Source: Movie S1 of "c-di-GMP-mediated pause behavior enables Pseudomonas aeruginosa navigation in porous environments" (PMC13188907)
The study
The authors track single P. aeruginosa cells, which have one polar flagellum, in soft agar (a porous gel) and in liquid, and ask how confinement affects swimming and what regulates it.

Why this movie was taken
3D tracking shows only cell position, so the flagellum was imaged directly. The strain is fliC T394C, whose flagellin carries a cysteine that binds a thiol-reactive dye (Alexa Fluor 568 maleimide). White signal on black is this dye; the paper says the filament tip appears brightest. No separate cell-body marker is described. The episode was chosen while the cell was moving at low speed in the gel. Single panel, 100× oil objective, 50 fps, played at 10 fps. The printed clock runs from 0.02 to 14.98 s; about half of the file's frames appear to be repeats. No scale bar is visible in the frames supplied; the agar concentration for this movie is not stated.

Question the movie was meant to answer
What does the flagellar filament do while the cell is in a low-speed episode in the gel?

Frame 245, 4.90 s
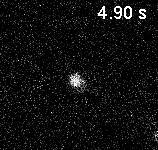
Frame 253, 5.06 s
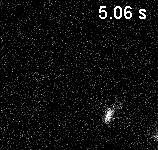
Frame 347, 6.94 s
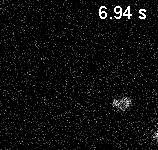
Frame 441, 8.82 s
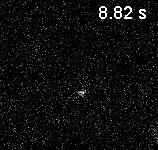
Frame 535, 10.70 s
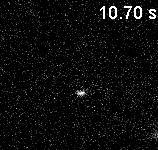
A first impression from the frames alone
Two different filament states behind the same lack of progress: active bunch and still extended tip. Frames: for about 2 s the bunched flagellin keeps its centre while its lobes and arcs rearrange between images about twice as much as noise. Within a second the filament is extended, and its tip stays still for about 2.4 s with a pose that does not exceed noise. Position tracking would score both as low speed. Inference: in the first, torque is probably spent on a turning or flexing filament that gives no thrust, perhaps a wrapped filament. In the second, the tip is snagged, the motor is stalled or paused, or the filament spins about a fixed axis. 'Low speed' may therefore mix motor-on and motor-stalled cells, which would load the motor differently and could matter for stator exchange or mechanosensing (speculative).

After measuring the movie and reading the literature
A trapped bacterium's flagellum: restless bunch, still tip
In one gel-trapped bacterium, the propeller filament spent two seconds gathered in a patch that changed shape faster than the movie could follow, then stretched out with its tip nearly still for over two seconds, but the movie cannot show whether the motor had stopped in the second state.

Whether the motor was running cannot be tested here: there is no body marker, no de-energised control and no second movie. What can be tested is how the filament image behaves, in one cell.

From 5.70 to 7.66 s the labelled filament is a patch about the size of a cell, its centre fixed to about 0.1 µm, passing through arcs, rings and paired lobes. Forty of 49 consecutive image pairs change more than noise allows. About 0.6 s later the filament is extended and its bright tip stays near one place until 10.74 s; only 9 of 60 pairs exceed noise, mainly at the start and end. Half a pixel of added jitter would have been detected. The tip does creep about a quarter of a micrometre.

The bunch loses all memory of its shape within one 40 ms sample: the change has reached 0.98 of its plateau (0.76-1.24). A simulated rigid helix moved only by heat reaches 0.17-0.67, and one turning at 7.5 Hz reaches 1.09. This favours a driven filament. It is a model with assumed constants, and it leaves out a loose filament on a soft hook. No rotation frequency was found, and much of the change is small displacement.

Several measurements narrow the claim. Extended tips at 2.94-3.46 s were restless in 12 of 13 pairs, and gathered signal at 7.70-7.94 s was quiet in 4 of 6. So gathered does not always mean moving, nor extended still; a continuum is possible. Only the tip is visible when extended, so the two states show different parts of the filament. A pinned filament spinning faster than the exposure would look as still as a stalled one. The 'stalled motor' reading is therefore untested.

The source paper shows part of this. Fig 2, cut from this movie, draws gathered signal over the body at 3.56 and 3.80 s, a compact spot beside the body at 0.20-0.24 s, and the start of the held tip at 8.26-8.54 s. All are labelled temporary entrapment. No figure viewed (1-4) or supplement text separates them.

The nearest opened study shows more wrapped flagella in P. putida in semisolid agar, and trapped cells. Wrapping in P. aeruginosa is known from viscous fluid, and rotation stops after surface tethering. What is left is a measured contrast from a single cell: one low-speed episode held a restless gathered filament and then a nearly still extended tip.

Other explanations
1. VIEWING GEOMETRY. Whole filament in view when gathered, only the bright tip when extended, so different parts are compared. For: total falls from about 19,200 to 7,300 and returns to about 14,000 at 11 s. Against: the held tip could have shown 0.5 px jitter. About 60% that it explains part of the contrast.

2. CONTINUUM, not two discrete states. For: extended tips at 2.94-3.46 s are restless (12 of 13 pairs), gathered signal at 7.70-7.94 s is quiet (2 of 6); ratio versus area Spearman 0.64 over overlapping windows. Against: clear contrast between the two named episodes. About 40%.

3. THERMAL motion of an undriven bunch. For: 0.7 px (0.08 µm) jitter is within thermal range. Against: rigid thermal simulations keep too much memory at 40 ms (0.17-0.67 against 0.98). Loose-filament case not simulated. About 20%.

4. STALLED OR PAUSED motor in the held state. For: still tip. Against: a pinned filament spinning faster than the exposure looks the same; slow creep. About 25%.

5. NOISE, compression, bleaching. Against: brightness-matched calibration, flat background lag curve, total CV 0.086. Under 5%.

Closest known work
Nearest, apart from the source: PMC9765564 (P. putida stators, opened): flagella and body imaged in semisolid agar; more wrapped mode there, cells sometimes trapped. Same: filament configuration changes in gel. Differs: tufted species, scored by run, no filament motion within a pause.

PMC13188907 (source, opened): same movie; both states called entrapment.

PMC6299084 (Shewanella, opened in passages): screw motion slows cells in viscous fluid and aids spread in soft agar.

PMC12820085 (opened in passages): wrapping gives passage through 1 µm channels; here there is no progress.

PMC11853445 (review, opened in passages): summarises P. aeruginosa wrap mode in 20% Ficoll. The primary paper, PMC9168846, could not be opened.

PMC6855561 (opened in passages): surface-tethered P. aeruginosa stop rotating within minutes; different setting and time scale.

PMC11633141 (abstract only): stator load dependence.

Left as new: the measured contrast, in one cell, between a restless gathered filament and a still extended tip within one gel episode.

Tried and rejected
Repeated frames as the cause of stillness: none decoded. Rotation frequency: strongest peak 7.5 Hz with 19% of one component's power, not convincing from 50 samples at 25 Hz. Moving shaft behind a still tip: no clear excess at 0.46-1.42 s, too dim at 8.5-10.6 s. Bunch change as pure displacement: registration removes much, not all. Registration of the 5.1-5.6 s bunch failed (shift 55 px), value discarded. Gathered always restless: not upheld, 2 of 6 pairs at 7.70-7.94 s. Extended always still: not upheld. Gathered always over the body: not upheld, Fig 2 panels 4-5. Equal lack of progress: the body ellipse at 8.46 s lies near (109,91), about 2 µm from the earlier bunch centre, so the body may have moved.

